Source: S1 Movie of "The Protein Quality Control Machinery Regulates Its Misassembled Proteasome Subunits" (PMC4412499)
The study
The authors use budding yeast, Saccharomyces cerevisiae, carrying a truncated form of Rpn5, a subunit of the proteasome lid, to ask how cells handle defective proteasome subunits. The truncation (Rpn5ΔC) removes 34 amino acids from the C-terminus and makes growth temperature sensitive. Normal proteasomes are known to be enriched in the nucleus of growing yeast.

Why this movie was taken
It follows living cells over time, to complement still images of where the truncated protein lies. The cells (strain SB148) express Rpn5ΔC with GFP at its N-terminus from a galactose-inducible promoter, in galactose medium (SC-GAL); the temperature is not given for this movie, but the default was 30°C. Green reports GFP-Rpn5ΔC. There are two unlabelled panels of the same field: left, a grey transmitted-light view (probably DIC); right, GFP fluorescence. No nuclear or other compartment marker is shown. One frame every 10 min for 2.5 h (16 frames). No clock or scale bar.

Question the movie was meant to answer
Where is the GFP-Rpn5ΔC signal in the mother cell and in its bud or daughter, and does its distribution change over time?

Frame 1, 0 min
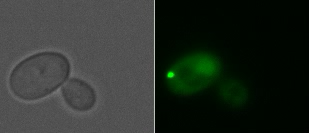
These budding yeast cells depend on the proteasome, whose lid, including Rpn5, carries the enzyme that strips ubiquitin from captured proteins before the core degrades them. The C-terminal helices of the lid subunits pack into one bundle at the centre of the lid (PMC4749569), so Rpn5ΔC probably incorporates poorly, leaving the cell to tolerate, degrade or sequester the defective protein. GFP-Rpn5ΔC, made continuously in galactose, shows where it goes and whether the daughter receives it.

At the start, the mother holds the protein in two forms. A diffuse pool fills the cytoplasm and is enriched in a broad, rounded region toward the daughter-side end, probably the nucleus, where normal proteasomes concentrate; some subunits may therefore still enter proteasomes or be imported. The dim central area is probably the vacuole, which excludes the protein. The rest is packed into one compact, intense focus at the mother's periphery, at the pole away from the daughter. This could be an aggregate deposit such as an IPOD, or a proteasome storage granule, though those are known mainly from starved, quiescent cells; without markers I cannot tell.

The attached daughter, about a third of the mother's projected area, has only faint diffuse signal and no focus. Part of that faintness is expected from a thinner cell. The mother may be retaining the focus, but one frame cannot show that, nor whether this is still a growing bud or a cell that has finished dividing.

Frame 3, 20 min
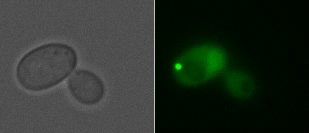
The mother keeps its deposit of GFP-Rpn5ΔC in place: the single focus stays compact at the pole away from the daughter for all 20 min. A particle free in the cytosol would probably wander over this time, so it may be tethered or wedged between vacuole and cell cortex. That fits an IPOD, which in other yeast studies is vacuole-associated and non-dynamic (PMC4635334), but a storage granule is not excluded. Its position opposite the probable nucleus argues against an intranuclear inclusion.

The enriched diffuse pool now fills the mother's daughter-side end and meets the dim compartment along a sharp edge at 20 min, probably a nucleus pressed against the vacuole, although focus could sharpen this edge.

The daughter is growing and the mother is not: the daughter's projected area rises by about a sixth in 20 min. Growth directed only into the smaller cell suggests a bud still being built rather than a finished daughter. Its diffuse signal, faint through 10 min, is somewhat brighter at 20 min, around a dim spot that is probably its vacuole. Continued galactose-driven synthesis, entry through an open neck, or simply a thicker bud could explain this, but so could focus, since the mother brightens slightly too. The daughter still has no focus, and neither cell has a new bud.

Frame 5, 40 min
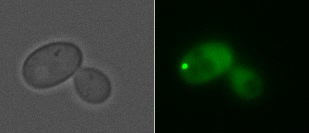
The daughter keeps growing and accumulating diffuse GFP-Rpn5ΔC, while the mother, whose size does not change, keeps the deposit. The daughter gains about another eighth in area from 20 to 40 min, as a bud would while growth is directed into it. Her signal rises most clearly in the half facing the mother, while the mother's enriched pool gets no brighter. Thickening explains part of this; the rest favours synthesis in the daughter, or entry of soluble protein if the neck is still open, over a general brightening, though the daughter may also have come into better focus. The brighter half may be cytoplasm beside a vacuole that lies in the dim outer half. There is still no focus in her.

The mother's focus stays close to the same place at the far pole as the pair drifts, strengthening the case for anchoring or trapping.

The mother's probable vacuole is more dynamic: one broad dim area becomes two dim patches at 30 min and an irregular band at 40 min, perhaps through lobing or by turning through the focal plane. The enriched pool's edge softens, and the pool spreads more evenly through the daughter-side half. My earlier nuclear reading was therefore too simple: this region probably includes cytoplasm packed around the nucleus and vacuole.

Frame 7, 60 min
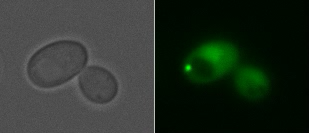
The mother now sorts GFP-Rpn5ΔC into more distinct compartments. Her probable vacuole goes from an irregular dim band to one rounded, dark compartment by 60 min, through lobe fusion or a change in the plane seen. Beside it, a brighter patch emerges at 50 min and sharpens by 60 min, standing above the intermediate signal in the daughter-side end and lying nearer the cell's middle than the earlier pool. This patch is a better candidate for the nucleus than the whole enriched region I first proposed, and suggests that some truncated subunit, free or in proteasomes, is still imported. Thick cytoplasm beside the vacuole remains possible.

The deposit stays at the far pole, now clearly in the narrow space between vacuole and cortex, as expected for an IPOD-like site. It is somewhat less intense than at 40 min but no narrower, so a small focus shift is enough to explain it and I would not call it dissolution.

The daughter is still growing, by about a tenth in area since 40 min, and brightens slightly, so her total diffuse protein rises by about a quarter. Her brightest region leaves the half facing the mother and reaches her middle by 60 min, just as the mother's patch draws away from the daughter. Two nuclei moving apart would look like this, but so would vacuoles rearranging in each cell. She still has no focus, and neither cell has a new bud.

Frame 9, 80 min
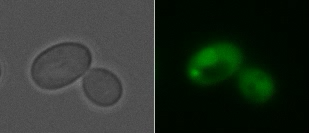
The mother rearranges her organelles, and the deposit moves with them. The brighter patch of GFP-Rpn5ΔC slides along one side of the cell from beside the vacuole toward the deposit's pole, becoming a distinct oval by 80 min, while the probable vacuole elongates toward the daughter side. A patch that travels as a unit and keeps its signal above the surrounding cytoplasm fits a nucleus better than cytoplasm merely squeezed by the vacuole, though that still needs a nuclear marker.

The deposit is compact and intense at its old place through 70 min, then at 80 min becomes dimmer and broader and has slid sideways around the pole, away from the flank the patch is moving along. The vacuole's edge stays clear, so the whole cell has not gone out of focus; the deposit has probably also moved in depth, although loosening or partial dissolution is possible. The approaching nucleus may be pushing it. My anchoring reading was too strong: the deposit is confined to this end, but can shift.

The daughter's average diffuse signal changes little and her growth slows, but her brightest patch crosses into the half away from the mother by 80 min, next to a small dim spot, probably vacuole. Patches moving in opposite directions as the daughter nears her final size would fit nuclear division; in other yeast the nucleus enters the bud when the bud is nearly full size (PMC8627559). No passage through the neck is seen. She has no focus, and neither cell has a new bud.

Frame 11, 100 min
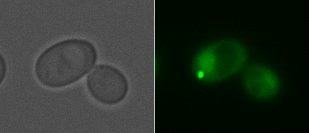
The mother still holds her GFP-Rpn5ΔC deposit, which regains its compact, intense form. It is dim and broad at 80 min, brighter at 90 and sharply defined at 100. Recovery this fast and complete favours a shift in depth at 80 min over partial dissolution, although reconsolidation or new material cannot be excluded. It has also kept sliding around the pole, and since 70 min has moved by about a quarter of the mother's width.

Her organelles have traded places around it. The large vacuole now fills the daughter-side half, squeezing the cytoplasm there into a thin, weakly labelled rim, and transmitted light shows a smooth rounded area at the same place. The probable nucleus rounds up at the opposite end, beside the deposit. My picture of a deposit wedged between vacuole and cortex therefore no longer holds: it stays at its pole without the vacuole next to it. Cortical attachment or a link to the nuclear envelope is possible, but the apparent contact may be only overlap in projection.

The daughter's diffuse signal is patchy at 90 min and smoother at 100, in both cases brightest in the half away from the mother. The brightest patches of the two cells now lie at opposite ends of the pair, where daughter nuclei would sit after division, though vacuoles filling the neck-facing halves could give the same picture. She still has no focus, and neither cell has a new bud.

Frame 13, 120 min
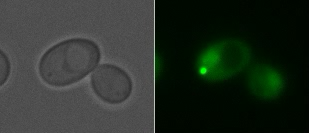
The mother's deposit makes a second brief excursion and comes back. At 110 min the focus of GFP-Rpn5ΔC is dim, blurred and slightly inward, overlapping the probable nucleus, and by 120 min it is again compact and intense at the far pole. Repeated fading and full recovery, as at 80 min, fits a persistent body moving in depth better than repeated disassembly and reassembly. It also argues against rigid cortical attachment; the deposit may be loosely tethered, or simply confined by the organelles. The overlap at 110 min does not show it inside the nucleus.

The vacuole stays in the daughter-side half, its round outline now clear in transmitted light and matching the GFP-poor area. The probable nucleus becomes more elongated beside it, perhaps pressed or tilted.

The daughter's diffuse signal becomes more concentrated away from the mother, possibly because of a nucleus there or a vacuole in the near half. She has no focus, and neither cell has budded.

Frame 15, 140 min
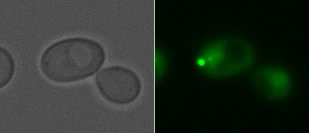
Mother and daughter probably separate between 130 and 140 min. Until then they behave as one rigid pair; then within one frame the mother turns by about 12° and the daughter by about 15° the opposite way, and their centres move apart by nearly a tenth. Two cells swinging open on a hinge is what splitting of the wall at the neck would produce; in yeast, separation follows enzymatic digestion of the primary septum (PMC4038553). So cytokinesis was probably complete by now, and the daughter that grew while the mother did not was a bud.

The deposit stays with the mother through this. It softens at 130 min and is again compact and intense at 140, still at her far pole. A small dark granule lies close to it in transmitted light from 120 to 140 min, but no such granule was there in the first 90 min, when the deposit was often as intense, so it may be only a neighbour.

The mother may be forming a second, much smaller cluster of GFP-Rpn5ΔC. A small spot appears at 130 min at the vacuole-facing edge of the probable nucleus, and one lies nearer the deposit at 140. If they are the same particle, it moves toward the deposit, as expected if small aggregates are gathered into a larger one, but two sightings cannot exclude a fragment of the deposit or a spot above or below the nucleus.

The daughter's diffuse signal gathers into a rounded patch in her outer half, strengthening the case for a nucleus there. She has no focus, and neither cell has budded.

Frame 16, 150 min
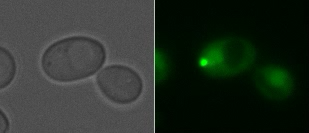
The mother ends the movie still holding one compact GFP-Rpn5ΔC deposit at the pole away from her daughter. The pair keeps its new, opened posture, so the swing at 130 to 140 min was a lasting change, as expected of separated cells. The dark granule seen in transmitted light again lies beside the focus and shifts slightly inward with it, but the deposit had no such granule in the first 90 min and similar granules elsewhere in the mother carry no focus, so I would not equate the two. The faint second spot is no longer distinct. It may have merged with the deposit, dispersed or left focus, so my suggestion of a second cluster remains unproven.

In the daughter, the diffuse protein now forms a clearer rounded patch above a dimmer surround, strengthening the case for nuclear enrichment, with a vacuole probably in the dim area.

Over 150 min the daughter grows from about a third to more than half of the mother's projected area and gains diffuse protein but no visible focus. Her average signal doubles by 60 to 80 min and then falls by about a fifth, and the mother's diffuse signal falls too, so bleaching, slower synthesis or turnover may contribute. This is consistent with the mother retaining the aggregate through the end of a division while soluble subunit is made or shared. Because the deposit was there at the start, the movie shows retention, not how the asymmetry arose. Neither cell has budded.

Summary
Proteasome lid subunits normally assemble into complexes enriched in the nucleus. Rpn5ΔC probably assembles poorly, so the cell must use, degrade or sequester it. Throughout the movie the mother holds GFP-Rpn5ΔC in two forms: a diffuse pool, largely excluded from the probable vacuole, and one compact deposit at the end away from her daughter. The deposit dims and broadens at 80 and 110 min, then recovers by 100 and 120 min, more like movement in depth than dissolution.

Her organelles rearrange around it. From 50 to 90 min a brighter patch, probably the nucleus, moves to the deposit's end, while the deposit slides around the pole by about a quarter of the mother's width and the vacuole takes the daughter-side half. Wedging by the vacuole cannot be the whole explanation for its position.

The daughter is probably a growing bud at the start. She goes from about a third to more than half of the mother's projected area while the mother barely grows, fastest in the first hour. Her diffuse signal doubles by 60 to 80 min, through synthesis, an open neck and thickening, then falls by about a fifth. Her brightest region moves from the neck-facing half at 40 min to the outer half by 90 min, and becomes a rounded, probably nuclear patch at the end. Between 130 and 140 min the two cells abruptly swing apart, probably cell separation. The daughter never shows a focus, and neither cell starts a new bud.

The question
The movie answers this for one pair. In the mother, GFP-Rpn5ΔC is both diffuse and concentrated in one persistent deposit; in the bud, later daughter, it is only diffuse. The 0, 40, 120 and 150 min frames show this clearly, and 80 min shows the deposit's temporary dimming. The diffuse pool does change: the daughter brightens over the first hour, and the brightest patches of mother and daughter end up at opposite ends of the pair by 90 min. The deposit's asymmetry does not change, even as the cells separate.

The deposit is already present at the start, so the movie cannot show how it formed, and one pair cannot show whether retention is general. Without markers, it identifies neither the nucleus nor the deposit type.

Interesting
1. The pair probably divided its nucleus during the movie. Only the daughter grows, the bright patches move to opposite ends between 40 and 90 min as her growth slows, and the cells swing apart at 130 to 140 min. If so, the deposit stayed in the mother through mitosis and separation. Moderate confidence, since no nucleus is seen crossing the neck and organelle rotation could mimic the patches. Test with a tagged histone and a septin or Myo1 neck marker.

2. The daughter reaches average diffuse levels near the mother's by 80 min without a visible focus; even a spot as bright as the mother's brief second one would have stood out in this plane. Deposits may need nucleation, time or age-related damage as well as protein. Moderate confidence in the observation, low in the cause. Test by quantifying z-stacks and following daughters for longer, with and without Hsp104.

3. The deposit stays near one end but slides as the probable nucleus arrives beside it, suggesting loose tethering or confinement, perhaps with a push from the nucleus. Moderate confidence in the movement, low in the push. Test with fast 3D tracking, IPOD, storage-granule and nuclear-envelope markers, and actin disruption.

